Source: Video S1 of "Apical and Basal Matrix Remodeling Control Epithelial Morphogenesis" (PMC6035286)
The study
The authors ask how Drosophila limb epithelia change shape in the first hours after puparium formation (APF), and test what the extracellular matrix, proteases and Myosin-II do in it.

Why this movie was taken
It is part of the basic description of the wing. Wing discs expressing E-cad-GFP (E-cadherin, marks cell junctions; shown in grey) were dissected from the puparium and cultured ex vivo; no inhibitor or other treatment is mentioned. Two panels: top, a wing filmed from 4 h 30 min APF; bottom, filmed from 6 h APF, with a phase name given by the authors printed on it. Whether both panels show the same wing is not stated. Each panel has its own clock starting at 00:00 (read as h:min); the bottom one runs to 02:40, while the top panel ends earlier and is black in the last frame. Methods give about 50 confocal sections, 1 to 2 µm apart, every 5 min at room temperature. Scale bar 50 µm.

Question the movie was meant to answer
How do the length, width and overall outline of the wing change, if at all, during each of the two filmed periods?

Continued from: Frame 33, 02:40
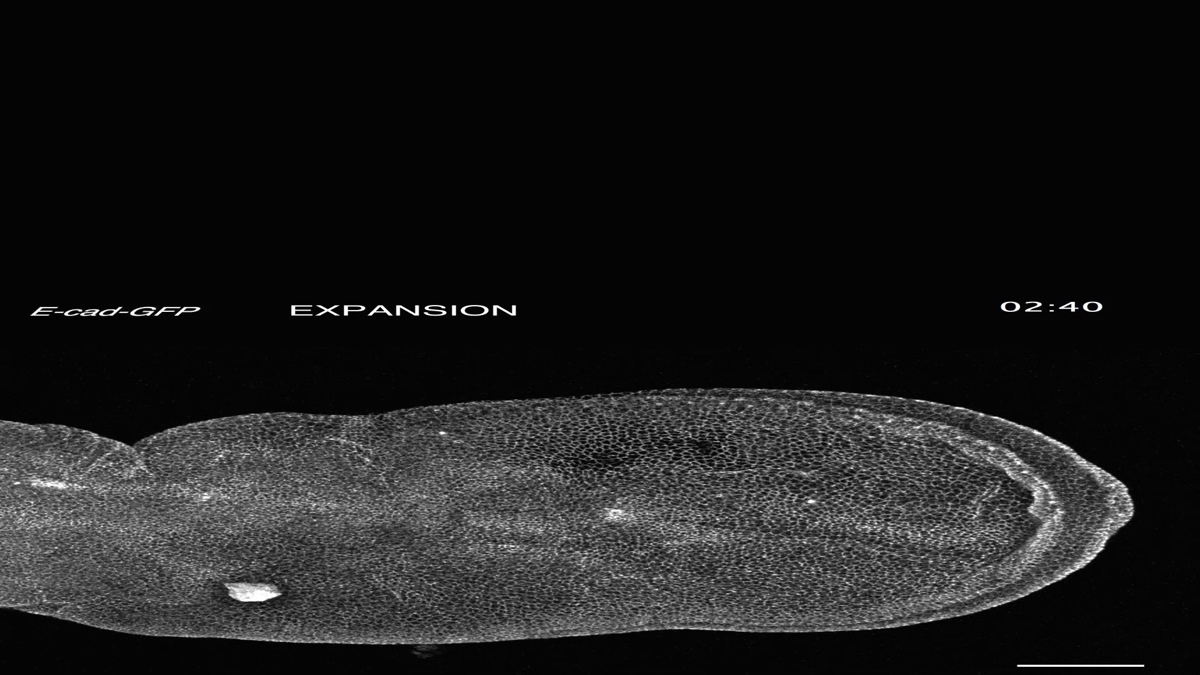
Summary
The pupal wing is a two-layered epithelial sac, and cells within each sheet are coupled by E-cadherin junctions. Cell rearrangement and shape change can therefore reshape the whole organ without growth, within limits set by apical and basal matrix. From 4 h 30 min APF, the younger wing narrowed along its whole blade while its tip moved away from its base. The outline fits convergent extension, but the added length lay mostly near the tip, and neighbour exchange could not be resolved; companion movies of this study are presented as showing it. After about 00:50 the distal blade began to widen while the proximal blade had not.

From 6 h APF, the second wing barely changed until 00:20, then grew in both axes. Blade apices visibly opened by 01:00 and more so by 01:25, while their E-cad-GFP mesh stayed continuous. Apex spacing rose by roughly a quarter to a third, enough to explain most of the area gained. Cells probably flattened from columnar toward cuboidal, but no height was seen. Growth slowed after 01:25, length levelled off by about 02:05, and width nearly did so by 02:40. This movie does not test Myosin-II, proteases or matrix. In a companion movie a wing given a Rho-kinase inhibitor kept its width while its control first narrowed by about 17% and then began to widen. Other work shows that blocking apical or basal matrix removal impairs wing elongation and expansion by 7 h APF (PMC7063672).

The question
The movie answers clearly for these outlines, though with one wing per window. Between 00:00 and 00:40 the younger blade lost about 14% of its mid-blade width, while its base landmark-to-tip length rose about 10%, reaching about 15% by 01:00. A blunt oval became a slimmer, tapered blade.

The 6 h wing instead enlarged in both axes. From 00:00 to 02:40, notch-to-tip length rose about 23% and mid-blade width about 50 to 55%, turning a strap into a broad paddle. The 00:40, 01:25 and 02:05 frames show the progression. About 6% of the width came in one step, 01:10 to 01:15, when the whole wing shifted, so a roll of the sample may have added to it. The picture appears stretched along the blade, so true length-to-width ratios should not be read from it. The answer is partial for the transition: 5 h 30 min to 6 h APF is missing, and the wings may differ. Culture effects cannot be excluded.

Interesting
1. The younger blade narrows without stretching much. Between base landmark and distal blade it lengthens only a few percent while narrowing by about 13 to 15%, and its apices crowd together across the width. Pure neighbour exchange would keep cell spacing, so apical narrowing or out-of-plane bending probably contributes. The tip's gain may include margin cells turning into view. Cell segmentation with orthogonal sections would separate these.

2. Expansion changes character. Until 01:00 the distal blade stretches about equally along and across; after 01:45 it spreads almost only in width. Apices also open unevenly, staying about a tenth closer together along a longitudinal band. The band could be prospective vein tissue or cells whose matrix persists longer. The pattern is clear, its cause a guess. Vein markers and tagged collagen IV, imaged with cell height, would test this.

3. A jagged step lies inside the distal rim from 01:10, and from 01:25 to 02:25 the blade sheet creeps toward it faster than the rim advances. A blade spot approaches the tip by about 6%, and the cells around it move with it, so debris is not the explanation. The sheet may be tucking into a fold, or passing out of the imaged depth. The movement is fairly secure, the fold is not. Similar bands appear inside the rim of the companion control wing. Membrane-labelled clones followed in full-depth orthogonal views would decide.

